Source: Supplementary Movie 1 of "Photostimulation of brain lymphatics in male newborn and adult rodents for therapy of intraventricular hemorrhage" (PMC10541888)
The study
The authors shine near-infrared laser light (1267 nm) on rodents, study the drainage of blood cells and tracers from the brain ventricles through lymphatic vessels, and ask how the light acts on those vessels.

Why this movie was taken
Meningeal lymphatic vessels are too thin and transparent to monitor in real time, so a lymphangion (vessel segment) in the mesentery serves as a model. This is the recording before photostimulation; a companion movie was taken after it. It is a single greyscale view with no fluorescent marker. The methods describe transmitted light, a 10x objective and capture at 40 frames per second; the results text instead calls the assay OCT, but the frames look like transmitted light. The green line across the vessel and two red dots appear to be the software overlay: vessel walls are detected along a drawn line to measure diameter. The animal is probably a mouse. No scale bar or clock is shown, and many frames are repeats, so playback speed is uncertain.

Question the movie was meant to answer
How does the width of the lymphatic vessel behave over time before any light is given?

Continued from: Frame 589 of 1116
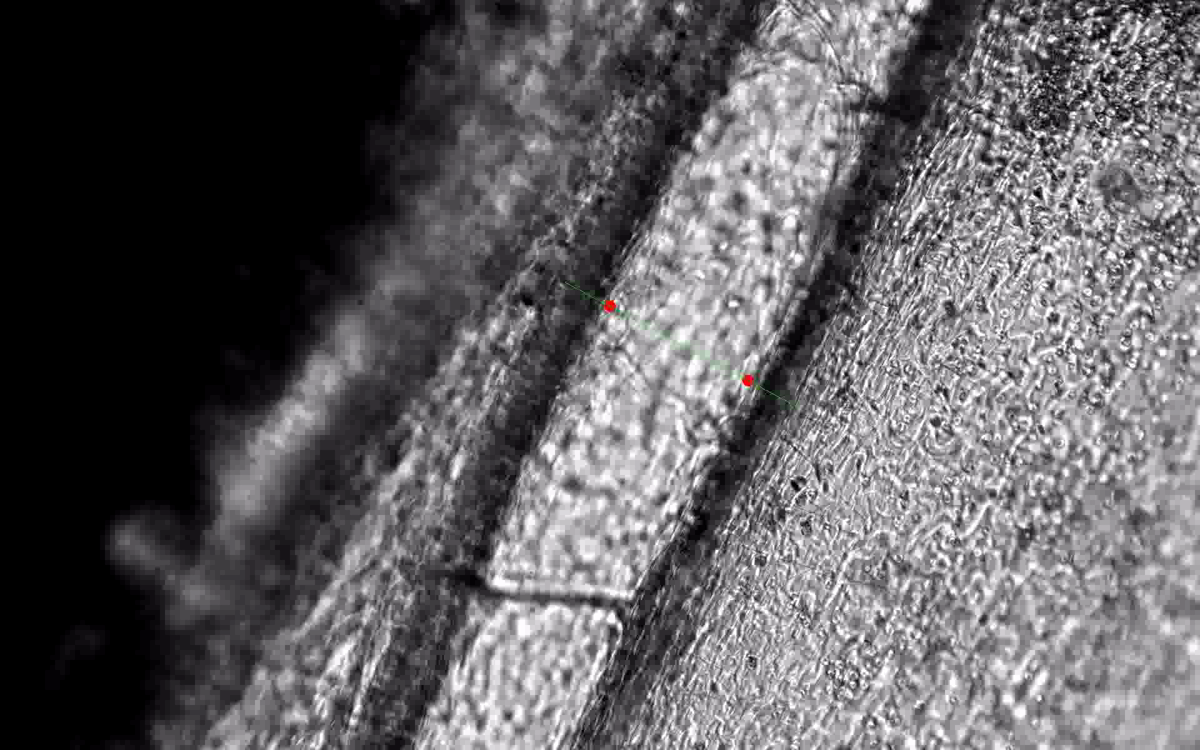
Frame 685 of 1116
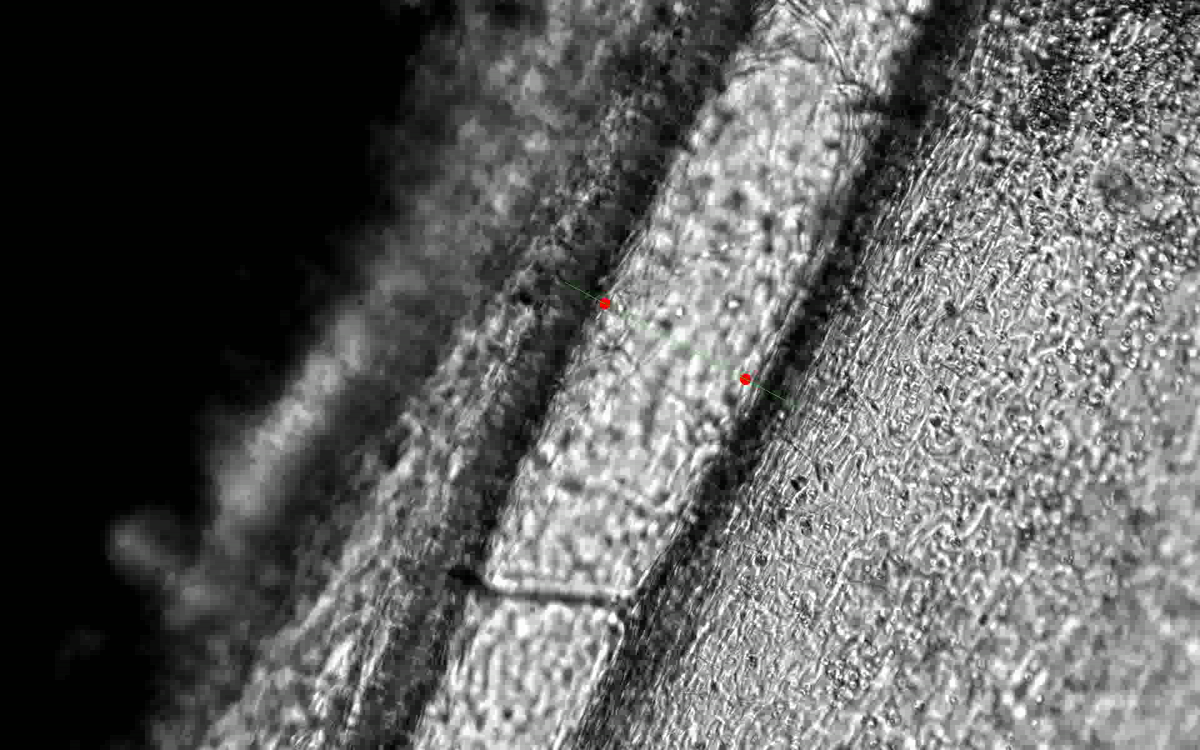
Lymph flow toward the lower end slows and stops over this stretch while the wall stays quiet. A dark body, probably an immune cell, travels about 2.7 vessel widths by frame 651. A bright body nearer the measurement line covers only about 0.4 of a width between frames 599 and 655, although the two lie at a similar place across the vessel. They are probably at different depths, the slower one close to the front or back wall. By about 680 nothing in the lumen moves. The recording appears to skip just before frame 685, so the bright body that lies higher at the end need not be the same cell and gives no evidence of backflow. The tracked walls end about two percent farther apart, but part of that step falls at the skip.

Blood thins and thickens independently: a slow piece and single red cells pass above the bar, then a fuller string from about frame 660. The lower bar loses its dark column over much of its length at frames 677 to 683 and then fills again, the clearest sign yet that it is a blood vessel packed with red cells. The beaded streak above the measurement site brightens and fades in place, and may be a further fine vessel.

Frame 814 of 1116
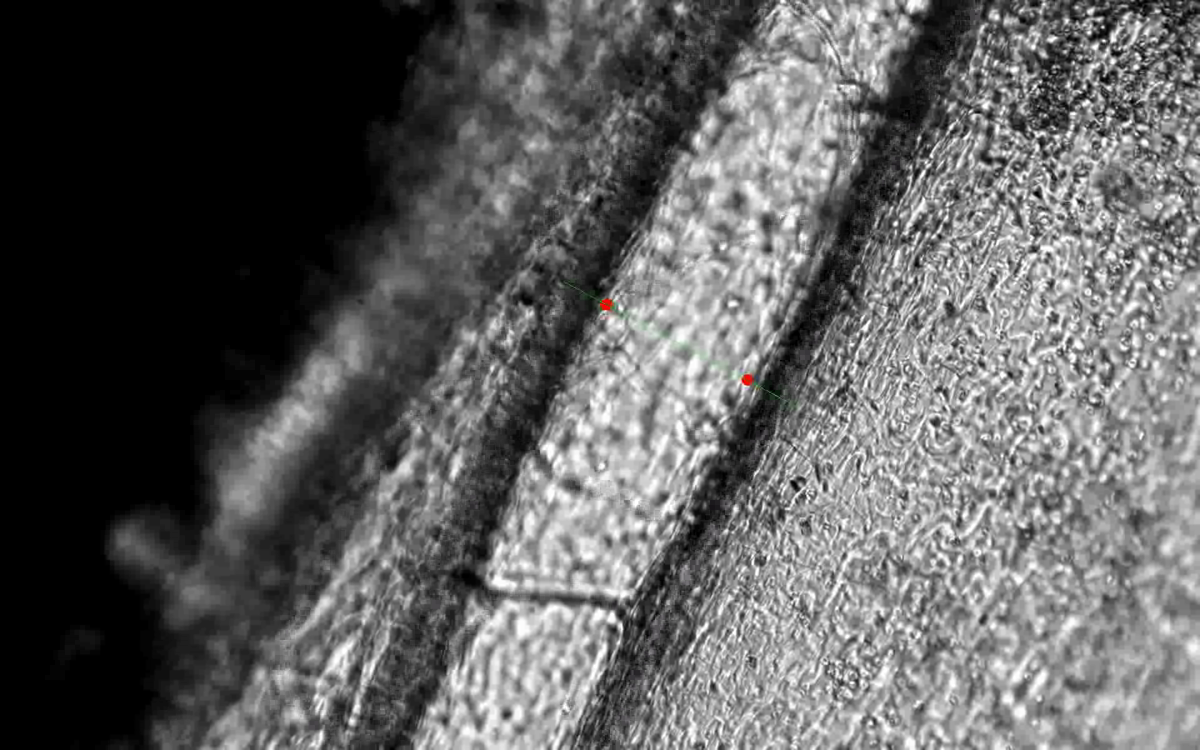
Lymph starts from rest, runs toward the lower end and stops again, all without a local squeeze. A bright body, probably an immune cell, hardly moves until about frame 700, then travels about 1.1 vessel widths before halting near the lower bar by 814. In mid-flow a dark body overtakes it and covers about three vessel widths between frames 747 and 809. Both follow the vessel axis, so the direction is not in doubt; the slower body probably rides near the wall. Flow peaks near frame 750 at about one vessel width every 18 frames.

The tracked walls scatter by up to five percent here, more than before, but in no sustained direction, and their average stays about two percent above the opening level. The extra scatter is mostly single-frame jumps of a tracking dot.

Red cells pass almost continuously through the fine blood vessel above the bar from about frame 690 to 815, as overlapping trains from the hooked wall to the opposite wall. The line below the measurement site and the lower line can be present together because they are separate fine vessels. The beaded streak recurs in place along its own path.

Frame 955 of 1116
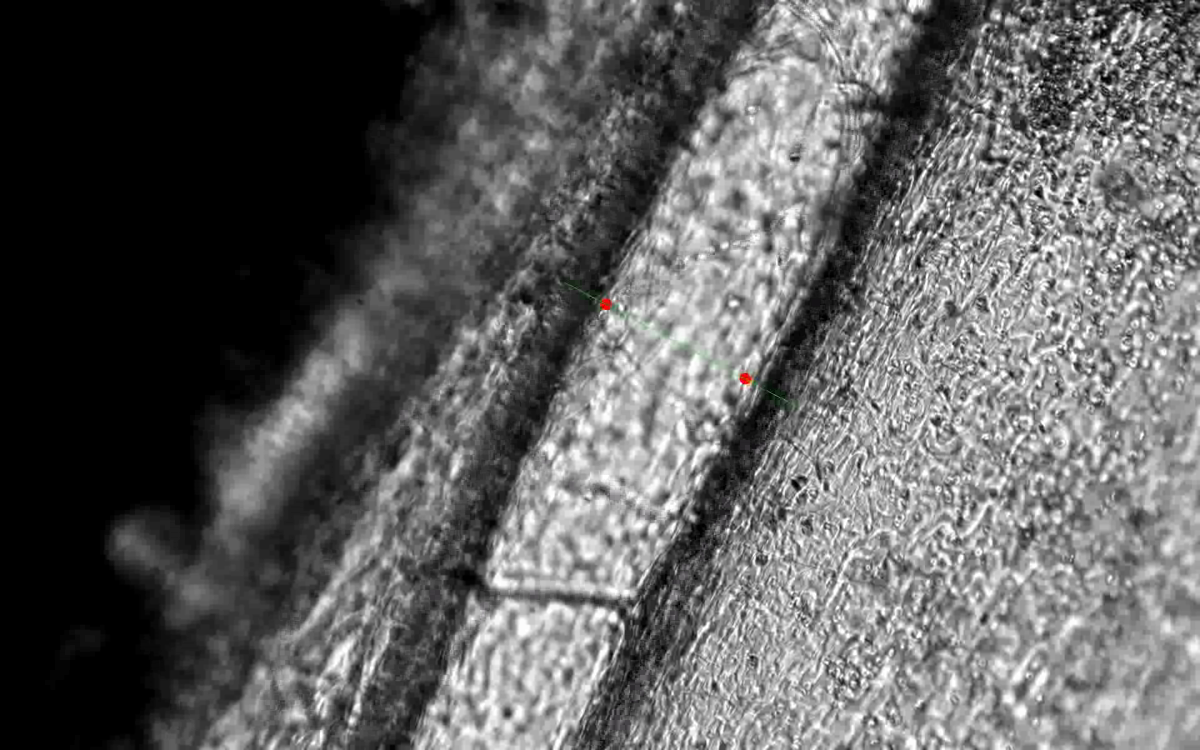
Lymph sways rather than streams. It is still until about frame 840, moves about 0.6 of a vessel width toward the lower end by 875, turns, and drifts back toward the upper end by about half a width between 885 and 923 before turning again. Several bodies, probably immune cells, make this excursion together, so the whole column moves. The bright body near the lower bar shifts only about a quarter of a width over the whole period, as a cell in the slow layer by the wall would.

The tracked walls keep the same average, with scatter of a few percent from single-frame jumps, so this segment neither pushes lymph forward nor pulls it back. Pressure at the two ends of the segment is probably almost balanced, and the still lines at the upper end again show no valve closing against the reversal.

A dense run of red cells crosses above the bar completely at about frames 843 to 860. Afterwards the fine blood vessel carries only scattered cells, seen as short pieces and broken lines, until it begins to refill near 945.

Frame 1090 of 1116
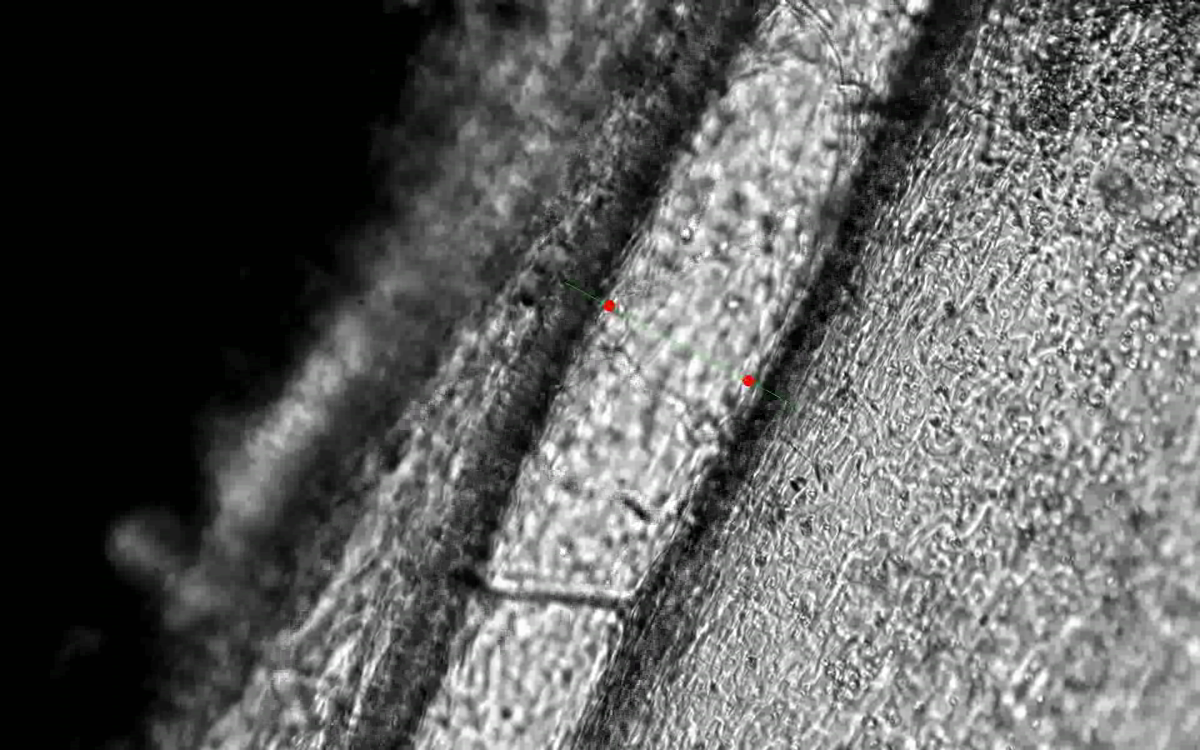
The lymphangion reaches nearly the end of the recording without a beat, its tracked walls keeping the same average, while lymph goes through one more stop and start. Cells move toward the lower end until about frame 985, then all of them stand still, including two dark bodies beside the measurement line, until about 1040. They then leave together, and one of them travels about 1.4 vessel widths toward the lower end by 1083. Because bodies at different places stop and start together, the lymph itself stalls and moves on, and the cells are not caught on the wall. The bright spot near the measurement line that never moves at all is a feature of the wall or mesentery.

The fine blood vessel above the bar fills again, with overlapping trains of red cells from about frame 960 to 1020, a very dense one with sharp ends from about 1035 to 1065, and a new one entering at the hooked wall near 1087. Each crosses from hook to opposite wall along the same path. The bar shows another brief plasma gap near frame 1000.

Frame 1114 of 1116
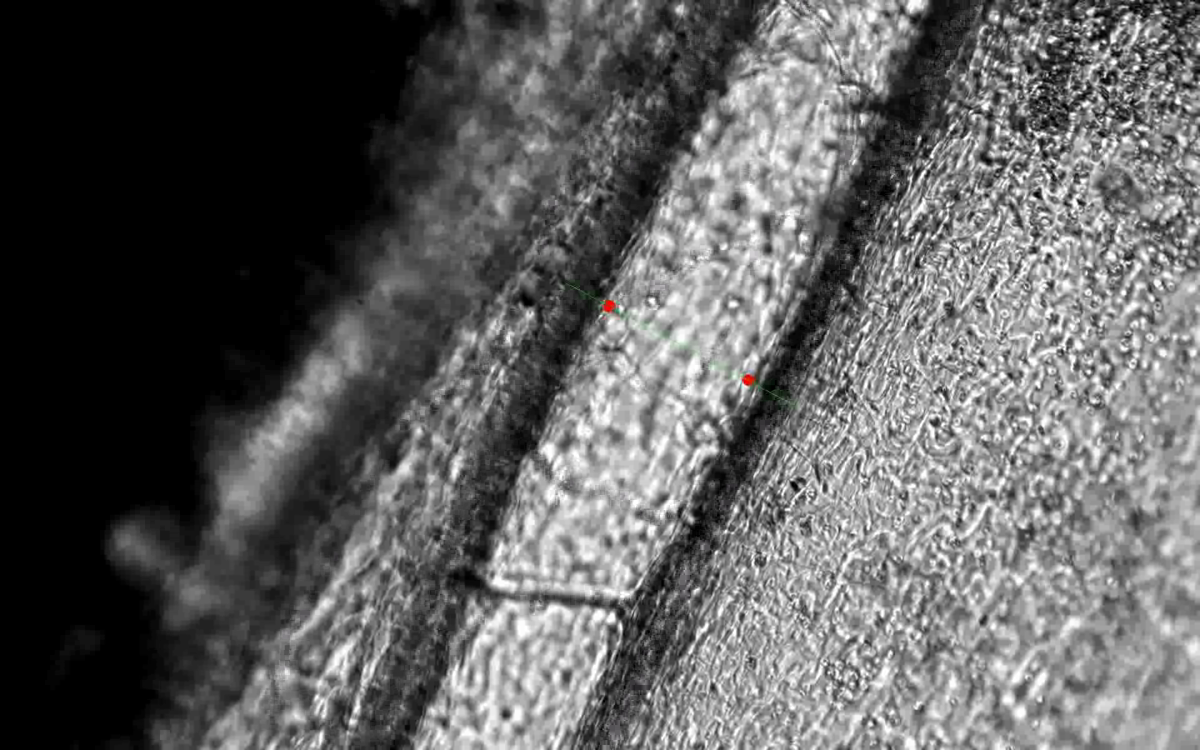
The lymphangion ends the recording with lymph rushing through a quiet wall. Bodies, probably immune cells, run toward the lower end at about one vessel width every 15 to 18 frames; one dark body covers about 1.7 widths between frames 1091 and 1113. The tracked walls end within about one percent of where they began, so before light this segment shows near-constant calibre and passive, stop-and-start flow, with no visible beat.

A last train of red cells sweeps through the fine blood vessel above the lower bar: its dark front starts by the hooked wall, crosses mid-lumen and reaches the opposite wall while the hooked end clears, with single cells and plasma gaps behind it. The fixed path, single direction and gaps identify blood in a vessel over or under the lymphatic, so these crossings say nothing about lymph pressure or valves.

The small bright body near the measurement line also moves toward the lower end, and with the dark bodies it confirms the direction of lymph flow at the close.

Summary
A mesenteric collecting lymphatic moves lymph when its muscle squeezes a segment and one-way valves prevent backflow; between beats it rests at a calibre set by muscle tone and lymph pressure. No clock is shown, so times are frame numbers. From frame 1 to 1116 this lymphangion shows no beat. Its tracked width holds until about frame 48, dips by about 4% by frame 70, recovers to about the starting level by 380, and ends about 2% above it.

Lymph nevertheless flows. Small bodies, probably immune cells, travel along the lumen in surges toward the lower end (strongest near 275, 375, 525, 750 and 1105), separated by stalls (about 455–505, 985–1040) and slow reversals (388–455, 885–923). Net transport is toward the lower end, by more than ten vessel widths.

The dark line above the lower bar is almost certainly red cells passing in trains through a fine blood vessel, always from the hooked wall to the opposite one. The bar shows brief plasma gaps and is probably a second, packed vessel.

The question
Before light, the vessel keeps a nearly steady width with no phasic contraction. Tracked separation in every second frame varies from about 4% below to 2% above its opening level, leaving aside single-frame jumps. The dip is seen all along the segment at 1–3%, so it is probably real motion, though slight tone, lower filling and a small focus change cannot be separated. The late 2% widening is weak: wall edges measured independently end within about 1% of the start. Frame 1 reads low, so comparing other frames with it exaggerates widening.

The companion recording after light, with the same overlay, shows four narrowings of about 24–35%, some 550–610 frames apart. Beats of that size would have been obvious here, and one or two would fit in this length if playback speeds match. One pair of recordings, with different views and no unlit control, cannot show that light caused the difference.

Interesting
First, lymph flows forward, stalls and reverses while this wall stays quiet. Neighbouring segments, breathing or gut movement could supply the pressure. I am confident of the motion, unsure of the source. Imaging several lymphangions at once, with pressure recording, would show it. It matters because flow in this model does not require local beats, so width alone may misjudge transport.

Second, the shallow dip near frame 70 follows the start of a brief forward surge at about 45. It could be weak muscle tone, reduced filling or focus change; confidence is low. Calcium imaging of lymphatic muscle with a focus reference would separate them.

Third, lymph moves back past the level of the curved lines at the upper end without those lines shifting. If they are valve leaflets, slow backflow did not close them; they may also be folds or lie out of focus. Labelled endothelium and tracer beads at full frame rate would tell.

